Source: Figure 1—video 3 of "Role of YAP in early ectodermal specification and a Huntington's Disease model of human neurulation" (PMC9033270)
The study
The authors grow human embryonic stem cells (RUES2 line) on circular micropatterns 500 µm across, where they self-organize into "neuruloids", a culture model of human neurulation. Cells get 3 days of neural induction (SB431542 and LDN193189), then BMP4 with SB431542. The authors ask what YAP, the transcription coactivator controlled by the Hippo pathway, does in this process, and compare normal cells with cells carrying a Huntington's disease mutation.

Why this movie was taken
It is a close-up of part of one normal (WT) colony, with no Hippo-pathway drug, filmed live from 18 to 24 h after BMP4 was added on day 3. Green is YAP itself, tagged with GFP at its C-terminus on both endogenous gene copies. The line also carries a red nuclear marker (H2B-mCherry), not shown here; a companion movie shows the same region with both colours. Single panel; no printed clock or scale bar is visible in the two frames seen, and the frame interval is not stated.

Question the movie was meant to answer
How do the level of YAP and its location, across the colony and within individual cells, behave over these hours after BMP4?

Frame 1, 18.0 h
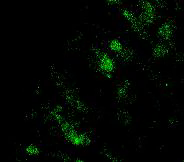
These human ectodermal progenitors have had three days of neural induction and then BMP4, which in neuruloids drives the colony's outer cells toward non-neural fates (epidermis, neural crest, placode) while the centre stays neural. The companion wide-field movie contains this same region, and its clock puts this frame at 14 h of BMP4 with 30 min between images, so the label hours quoted in these notes are only pointers. YAP is a possible link between cell mechanics and that fate choice. When the Hippo kinases LATS1/2 are active, they phosphorylate YAP, which is then held in the cytoplasm or degraded. When they are less active, YAP enters the nucleus and works with TEAD factors to switch on genes. Because GFP is fused to both endogenous copies, the signal follows the cells' own YAP, both its amount and its location.

At this point YAP is very uneven. A minority of cells hold strong signal while neighbours are barely above background. Most of the strong cells form a broken band roughly 25–40 µm inside the colony edge, about five times brighter on average than the outermost 12 µm; one compact cell lies close to the edge. The companion H2B signal shows nuclei out there too, so many rim cells are YAP-poor at this stage, as is the deep tissue. BMP4 access alone would favour the very outermost cells, so tension or crowding may matter as well. The rounded patches lie over H2B-bright nuclei, so their YAP is probably largely nuclear. The elongated streak covers a nucleus at its inner end but an H2B-poor stretch toward the edge, so part of it is probably cytoplasmic.

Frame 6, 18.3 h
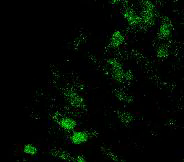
YAP's uneven distribution persists over this half-hour step, with mostly the same cells near the rim still carrying the strong signal, but individual cells shift within it. The elongated streak near the border has resolved into two compact ovals side by side, each lying over its own H2B-marked nucleus in the companion movie. This favours two neighbouring cells with largely nuclear YAP. They could also be daughters of a recent division regaining nuclear YAP, but no division is visible.

Deeper in, the brightest patch has given way to a dimmer, more drawn-out signal slightly farther into the tissue, while the compact cell beside it stays bright. If this is the same cell, YAP may have left its nucleus: in cultured human cells, YAP can leave the nucleus and return within 0.5–2 h [PMC7486942], so one such cycle could fall between images here. Cells sliding through the focal plane, or nuclear envelope breakdown before division, would look similar. Since neighbours change in opposite directions, there is no clear sign of a colony-wide YAP response.

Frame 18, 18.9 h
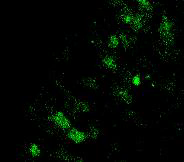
The cells near the rim keep their high YAP while cells deeper in keep changing, so YAP behaves here as a cell-by-cell property rather than a tissue-wide response to BMP4. The adjoining pair near the border stays strong and compact over this further hour, only elongating and shifting slightly, and still lies over two nuclei. This supports two stable, largely nuclear pools. The cell nearest the empty ground also persists.

Just inside the pair, a dimmer neighbour brightens and then fades, while farther in a drawn-out signal gives way to a compact patch. YAP import and export could do this, but so could nuclei moving through the focal plane in this crowded epithelium.

The new feature is a very bright spot, smaller than most nuclei, deep in the tissue, with faint specks beside it. The companion H2B signal there is only moderate, with no condensed chromatin filling the spot, so a mitotic cell or a shrunken dying nucleus fits poorly. A YAP-rich cell fragment or rounded-off piece of cytoplasm fits better, perhaps shed by a dying cell. It should not be read as YAP activation.

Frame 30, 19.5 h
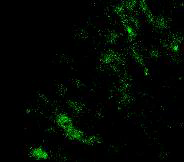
YAP stays concentrated in the cells near the rim while its distribution deeper in keeps changing. The adjoining pair still holds strong signal, now forming an almost continuous arc with a dimmer third neighbour, and the cell nearest the empty ground also stays bright over its nucleus. Lasting two hours so far, this looks like a sustained cell state with YAP largely in the nucleus.

Deeper in, one compact cell first becomes rounder and fuller, then its signal spreads over a wider, dimmer area. Rounding followed by nuclear envelope breakdown would do this, as would YAP export or an overlapping neighbour; no division is visible. Nearby, thin drawn-out streaks appear, perhaps cytoplasmic YAP in slender cells squeezed between others, or narrow nuclei seen edge-on.

The small, very bright spot is gone, but two others have appeared: one farther along the rim, present in both images of this hour, and one deeper in. They come and go independently of the nucleus-sized patches, which argues against sustained YAP activation and fits small cell fragments, although cells leaving focus cannot be excluded.

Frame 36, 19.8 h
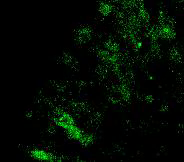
YAP signal becomes visible in more cells along the tissue's outer rim, while the established cells near the border stay high. Two rim cells that were faint half an hour ago now show broader, rounded, roughly nucleus-sized patches, and another compact one appears farther along. Mean signal over the outermost 12 µm rises by about two thirds. YAP may be rising there, since H2B brightness in the companion movie hardly changes, but a coordinated response needs to persist to be believed.

The adjoining pair and its third neighbour now form a nearly continuous chain, the third having brightened. The first cell has a small dim centre, much smaller than the patch. H2B is no weaker there than in the surrounding ring, so a nucleolus is not well supported; a small YAP-poor area over the nucleus, or noise, would do. The cell nearest the empty ground has elongated.

Deeper in, the slender streaks have mostly given way to broad, dim signal, so they were not stable cell shapes. Tiny bright specks are again present, perhaps debris from dying cells.

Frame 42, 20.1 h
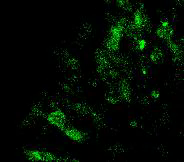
The rim brightening at 19.8 h lasts only in part: one of those rounded cells has faded, the one farther along is no longer where it was, and a third keeps a modest patch. Mean signal over the outermost 12 µm slips back but stays above its earlier level. That fits single-cell fluctuation on top of a possible slow rise, neither yet certain.

Deeper in, YAP signal that was broad and dim is now gathered into a compact patch and, nearer the rim, a two-lobed one. YAP re-entering nuclei could do this, and the lobes could be two adjoining nuclei, but nuclei rising into focus would look the same.

The border-side pair stays high but is now two bodies joined by a thinner bridge, while the third neighbour is no longer distinct. The inner body lies over a bright H2B nucleus, so its YAP is largely nuclear; the rounded outer one, with a slightly dimmer interior, also spreads over H2B-poor margins, so some of its YAP is probably cytoplasmic. The cell nearest the empty ground is more drawn out.

A small, intense spot inside the tissue has enlarged and brightened almost in place, over moderate H2B, and another caps a rounded cell where H2B is weak. They are probably cell fragments rather than mitotic cells.

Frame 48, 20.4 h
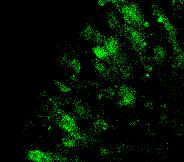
YAP signal has become stronger and more compact in several cells at once, from the outer rim to deeper tissue; the mean rises by about 40% in half an hour. One broad patch appears in the rim band, a dim area deeper in gathers into a rounded patch, and rim cells regain signal, one as a slender oval. H2B brightness in the companion movie is unchanged, so a simple shift of the whole tissue into focus fits poorly, and more YAP in several cells is the likelier reading. It need not be nuclear import: H2B is weak under some of the brightest new areas, so part of the signal is probably cytoplasmic.

The two-lobed patch is now two distinct ovals side by side, if they are the same cells. That favours two adjoining cells, possibly sisters, though no division was seen. The border-side pair stays joined, but its inner member is smaller and dimmer while its H2B stays bright, so its YAP, not its focus, has probably fallen. The cell nearest the empty ground is brighter and rounder at one end.

The intense spot is gone from its place, again arguing against sustained YAP activation there.

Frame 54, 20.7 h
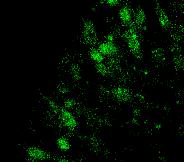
YAP is again diverging from cell to cell. The simultaneous strengthening at 20.4 h has partly reversed, though the mean remains about half as high again as in the first images. Along the outer rim, the slender oval and a neighbour have faded while another cell has strengthened. Deeper in, the rounded patch has become broader and dimmer. Opposite changes so close together argue against a uniform focus shift, although individual nuclei could still move through the focal plane.

The border-side pair has lost its bridge. Its previously dim inner member is now a compact, bright oval over an equally bright H2B nucleus, so that dip was temporary and its YAP is largely nuclear. The separation confirms two cells. The cell nearest the empty ground has dimmed somewhat.

In the rim band farther along, one broad patch is replaced by two separate ovals. H2B shows no condensed, paired chromatin there, so overlapping cells moving apart fit better than a division. The adjoining ovals nearer the rim persist with shifted positions, suggesting cell rearrangement without loss of YAP.

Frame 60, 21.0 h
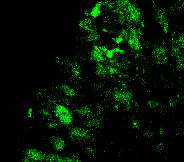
YAP rises again across the rim band, by nearly half in 30 min with H2B brightness steady, and now appears in two kinds of pattern: broad, nucleus-sized patches and small, very intense bodies. One of the adjoining ovals nearer the rim has been replaced by a compact body with a thin curved extension, while its partner remains broad and grainy. H2B is only average under this body and under a similar one just deeper, so neither is condensed chromatin. YAP-rich cytoplasm or fragments, perhaps pressed between or engulfed by neighbours, fit better than mitosis or nuclear import. The intense body at the very edge is different: it lies over bright H2B, and in the wider movie it is a rounded rim cell that has moved into this region.

In the border-side pair, the outer member is fuller and brighter while the inner one has dimmed again, although its H2B stays bright, so its recovery at 20.7 h was brief. A rim cell has gathered signal into a compact oval, and patches deeper in have strengthened, perhaps through YAP import or movement into focus. The two separate ovals are no longer distinct, which again favours shifting, overlapping cells over a division.

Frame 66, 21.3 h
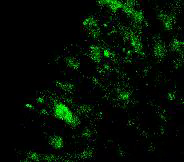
Most of the small, intense bodies seen half an hour ago prove short-lived, so they look even less like cells with sustained YAP activation. The one with the curved extension is now a single rounded body, much smaller than the nucleus-sized patch beside it, and the deeper one is no longer distinct. Breakdown or engulfment of dying-cell fragments would fit, although bodies may simply have left the focal plane. The body that remains is small for a mitotic cell and now overlaps fairly dense H2B, so it may be a dying cell's remnant. The bright edge cell has lost its intense patch, leaving signal at the rim farther along.

Several broad YAP patches have also dimmed, and the mean falls back by a quarter; one deeper cell now shows a small bright core within a faint halo. YAP export could contribute, but so could nuclei moving through focus. On the outer rim, the compact oval has become fainter and more drawn out, while a neighbour has strengthened.

The outer member of the border-side pair stays strongly YAP-positive and has lengthened inward, with a dimmer tail that may be cytoplasm or an overlapping cell. Its persistence argues against uniform signal loss and still favours cell-specific regulation.

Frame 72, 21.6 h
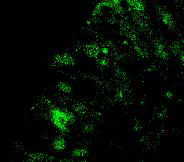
YAP stays high in the strongest border-side cell, but its distribution there has changed. The inward tail is gone, and the signal is now broader and roughly triangular around a small dim centre. In the companion movie that centre holds a small, very dense H2B body, far smaller than a nucleus. A nucleolus or an empty gap would not look like this; compact chromatin that excludes some YAP would, most likely a dying-nucleus remnant lying in or over the cell. H2B under the rest of the patch is only average, so much of this YAP may be cytoplasmic.

Along the outer rim, one cell's signal has gathered into a compact oval and a neighbour's has widened into two lobes, while a third cell farther along has nearly vanished. Beyond it, YAP arches around a dark area that is not empty: it holds YAP-poor nuclei, with the arch running through an H2B-bright rim cell. Deeper in, an elongated patch has become diffuse and the bright core has faded. These opposite changes again favour cell-by-cell behaviour, including movement through focus.

The small intense body persists, with a second brightening beside it. Both overlap dense, compact H2B, which supports dying-cell nuclei.

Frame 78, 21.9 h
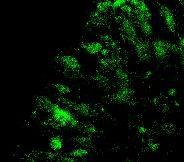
YAP signal strengthens in many cells together, most clearly in the rim band farther along the colony margin. Faint haze there has resolved into several elongated patches, a diffuse area deeper in has become a broad patch, and the two-lobed rim signal is now one fuller patch. Unlike at 20.7 h, few nucleus-sized patches weaken, and the mean rises by nearly half in 30 min. H2B brightness does not change with it, so a shared rise in YAP is more likely than the whole tissue coming into focus. Under the brightest of the new patches H2B is weak, so the rise is not simply nuclear import.

The strongest border-side cell stays high, but its dim centre has filled and its signal is now a continuous, inward-slanting oval. No separated daughters appear, which argues against mitosis; the dense H2B body no longer marks a hole in the YAP signal. The compact inner neighbour has brightened over its nucleus.

The small intense body beside the rim cell has dimmed while its H2B stays dense, and its companion has given way to diffuse signal, consistent with dying-cell remnants losing YAP. Two other compact bodies have brightened deep in the tissue, at least one over raised H2B; their identity is unclear.

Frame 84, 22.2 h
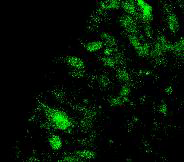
YAP holds the level it reached at 21.9 h while shifting between cells. In the rim band farther along the margin, many cells keep their patches and one has become much brighter, but near the border a small oval has faded to haze and another patch has spread out and dimmed. The mean is unchanged, so losses in some cells are balanced by gains in others. A uniform focus shift would not easily produce this, though single nuclei may still move in depth.

The strongest border-side cell now has a rounded, very bright core with a fainter extension tapering toward the colony edge. H2B is almost absent under the taper and only average under the core, so this cell probably holds YAP in its cytoplasm as well as its nucleus, with a process reaching the rim. The compact cell beside it stays high over an H2B-bright nucleus, a clearer case of nuclear YAP.

Deeper in, one broad patch has become two touching lobes. Adjoining nuclei, a bent nucleus or a division could explain this. The two compact bodies that brightened at 21.9 h are nearly gone, arguing against sustained YAP activation there.

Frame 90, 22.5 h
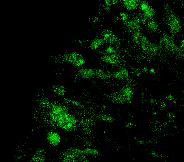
YAP in the strongest border-side cell has spread out. The very bright core seen at 22.2 h is now a grainier and dimmer patch, and the narrow outward taper has become a broader haze over an H2B-poor area, so YAP is probably spread through cytoplasm here. The compact neighbour has rounded up but stays bright over its nucleus, so general bleaching or focus loss is unlikely. YAP leaving the nucleus fits, as would nuclear envelope breakdown before mitosis or two overlapping cells sliding apart. The patch looks faintly two-lobed, but H2B shows no separated bright pair beneath it.

Elsewhere cells again diverge. Just inside the rim, faint haze has become a row of elongated patches, and a small border cell has regained a compact patch, while the very bright cell farther along the rim band has dimmed. Deeper in, the two touching lobes have become one broad patch, brighter on its inner side. Because the lobes did not separate, division is less likely there than shifting, overlapping nuclei.

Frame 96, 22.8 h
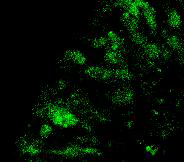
YAP has gathered again in the strongest border-side patch, so the spreading at 22.5 h was not a lasting loss. In human cells YAP can leave and re-enter the nucleus over 0.5–2 h [PMC7486942], which this spread and return could be, although the patch cannot be assigned to one nucleus. The inner half holds two intense lobes with a narrow, dimmer gap, while the outer part stays grainy and fainter. H2B beneath is even and only average, so two daughter nuclei are not supported; overlapping cells fit better. The compact neighbour has moved outward and its YAP has dimmed. Its H2B is still very bright and looks compact, so it has not drifted out of focus: its YAP has fallen, and the nucleus may be condensing.

Elsewhere, cells keep diverging. The small border cell has faded again, and the broad deep patch has lost its brighter inner side. Farther along the rim band, other patches have become fuller or more compact. Near the outer border, a broad patch has thinned into a long streak, perhaps one stretched cell or adjoining cells.

A small, intense, lobed body has appeared deep in the tissue, beside dense, compact H2B. A dying cell with YAP-rich pieces around its condensed nucleus fits well, and it is not evidence of YAP activation.

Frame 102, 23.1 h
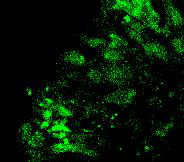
The strongest border-side patch has lost its intact pattern and is replaced, within a single half-hour step, by many small, intense, irregular bodies scattered along the border, with tiny specks beyond them. Most of these bodies lie over weak or average H2B, and the number of dense, compact nuclei there barely changes, so this is not nuclear fragmentation of many cells. YAP-rich pieces of cytoplasm, shed by one or more cells breaking up, fit better. Total YAP signal in this area also rises by about three quarters while H2B hardly changes, more than breaking up one cell should give, so material drifting in from above or beside probably contributes. Some bodies are flattened into bands, which suggests loose material moving during the scan. This brightness is not evidence of YAP activation.

The cells closest to the empty ground keep dim, rounded patches, so the disruption is local. Farther along the rim band, YAP has strengthened across a continuous group of cells, with H2B brightness steady. Just inside the rim, elongated patches have become rounder and more diffuse. The deep lobed body has shrunk to a faint spot, consistent with fragment breakdown.

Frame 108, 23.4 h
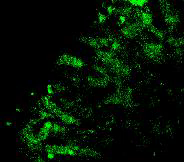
The border tissue again shows elongated, coherent YAP-positive patches over an unbroken field of H2B nuclei, so most of it is alive. Most of the intense, irregular bodies seen at 23.1 h are gone, and total YAP signal there is nearly back to its earlier level. In their place are a slender oblique patch, a lobed patch joining a curved, fainter band around a dark gap, and a long band deeper along the border. A sudden gain and loss of this size within half an hour each way fits loose YAP-rich debris passing over living cells better than widespread death. The strongest border-side patch has not returned in its old form, however, so that cell may have died or been displaced. Specks with almost no H2B lie over the empty ground, which supports shed debris.

Farther along the rim band, the continuous strong YAP signal has split into separate patches, leaving one very bright area and a few small compact bodies, some with little H2B. Single cells fall here while the outermost cells keep their mean signal, so this is not a general loss. The established rim cell stays bright and has lengthened, while the rounded patches inside it have become oblique or flattened, consistent with shifting cells.

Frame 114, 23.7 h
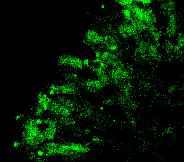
The border tissue keeps broad, coherent YAP signal for a second step after the 23.1 h disruption, an hour in all, which further supports living cells there rather than widespread death. The lobed patch and curved band have filled out into a nearly closed ring around the same dark gap. The gap is not empty: it contains H2B signal at least as strong as the ring's, so a small YAP-poor cell or nucleus surrounded by YAP-rich neighbours fits better than a vacuole or a nucleolus. The long band beside it persists. The slender oblique patch has given way to a compact border patch and a diffuse inner one, perhaps separate cells all along. Specks remain over the empty ground, so some debris is likely.

Farther along the rim band, strong YAP signal is continuous again. These cells probably stay YAP-rich while the brightest patches shift among them. The established rim cell remains high, and the outermost cells, YAP-poor in the first images, now carry strong signal, while much deeper tissue is still dim. The high zone has therefore spread outward to the colony edge rather than inward.

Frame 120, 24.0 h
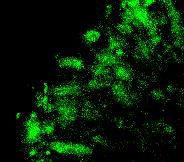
YAP ends this window, ten hours long by the wider movie's clock, far higher than it began: mean signal is about four times the starting level while H2B brightness has fallen by a tenth. The rise is greatest at the colony edge, about ninefold over the outermost 12 µm, so the high zone now runs from the edge inward all along the imaged rim, while the deep tissue stays comparatively dim. The ring has opened into a dense outer patch and a smaller, separate inner one, which supports adjoining cells around a YAP-poor one. The dense patch lies over raised H2B, so it includes nuclear YAP. The long border band persists, more compact, but its core lies over weak H2B, so it is probably cytoplasm of a stretched cell or of aligned cells rather than one elongated nucleus.

On the outer rim, one cell's irregular signal has become a smooth, rounded patch and lost its inward extension. Its H2B is dense and compact, so rounding, before mitosis or death, is as likely as reorientation. Just inside, diffuse signal has gathered into two nucleus-sized patches, through import or movement into focus.

The continuous YAP-rich group farther along the rim persists and is brighter, with only average or weak H2B beneath it. The overall gain in YAP therefore outlasts the individual fluctuations, but it is not confined to nuclei.

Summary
Human ectodermal progenitors control YAP through its abundance and location: Hippo kinases favour cytoplasmic retention or degradation, while reduced Hippo activity lets YAP enter the nucleus and work with TEAD. The clock of the wider movie of this colony shows that these images span 14–24 h after BMP4, one every 30 min; the hours below are labels. At 18.0 h, a few cells held strong YAP, most of them in a broken band roughly 25–40 µm inside the colony edge; most rim cells and the deep tissue were dim. Individual cells then brightened and faded independently, but the mean climbed unevenly, with peaks at 20.4, 21.0 and 21.9 h, to about four times its start by 24.0 h. The gain was greatest, about ninefold, in the outermost 12 µm, so the high zone spread out to the edge. H2B brightness fell only a tenth, and deep tissue stayed comparatively dim. At 23.1 h, intense YAP-rich pieces without condensed chromatin appeared along the border; coherent patches were back by 23.4 h, so widespread death is unlikely. Higher YAP at the rim may reflect BMP4 access, tension or lower crowding; none was measured.

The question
This movie answers the question largely for level, partly for location. YAP rises mainly in the outer band: compare 18.0 and 20.1 h with 22.8 and 24.0 h. Steady H2B in the companion movie argues against a focus shift or thickening as the whole cause, so increased YAP protein is likely. The wider movie shows the same band rising from a low, fairly even level at 0.5 h. Within cells, H2B shows some clearly nuclear YAP, such as the compact border-side cell (20.7, 21.9 h) and the cell nearest the empty ground (18.0 h). Other strong signal covers H2B-poor areas, such as the taper at 22.2 h and the long band at 24.0 h, so YAP also accumulates outside nuclei. In the companion colony given TRULI, which blocks LATS [PMC8149661], YAP is bright in many more cells, which fits LATS limiting YAP here. Without an unstimulated colony, the movie cannot show that BMP4 caused the rise, and one focal series cannot separate import and export from moving nuclei.

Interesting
1. Neighbouring cells change YAP differently within about 30 minutes (20.4–20.7, 22.2–22.5 h). Human cells can cycle YAP out of and back into the nucleus in 0.5–2 h [PMC7486942], so this could be pulsing that these images barely resolve, or nuclei moving through focus. The compact border-side cell dims and recovers while its H2B stays bright (20.4–20.7 h), which favours a real change. Confidence in pulsing is low to moderate. Tracking H2B-segmented nuclei in fast z-stacks, with and without LATS or myosin inhibition, would test it.

2. Elongated YAP bands lie along the lower border at 22.8 and 24.0 h. At 24.0 h the band's core covers weak H2B, so it is probably stretched cytoplasm rather than a flattened, YAP-rich nucleus; several aligned cells could look the same. A link to tension is a guess. Membrane imaging, then laser cutting or traction measurements, would test it.

3. Small, intense bodies appear repeatedly (18.9, 21.0, 22.8, 23.1 h). Many lie over ordinary H2B and look like YAP-rich cytoplasmic pieces, whereas one near the rim keeps dense, compact H2B for at least two hours (from 21.3 h) and another lies beside such H2B (22.8 h). Cell death is moderately likely for the latter kind. A live caspase-3 reporter would decide, and a caspase inhibitor should reduce them.

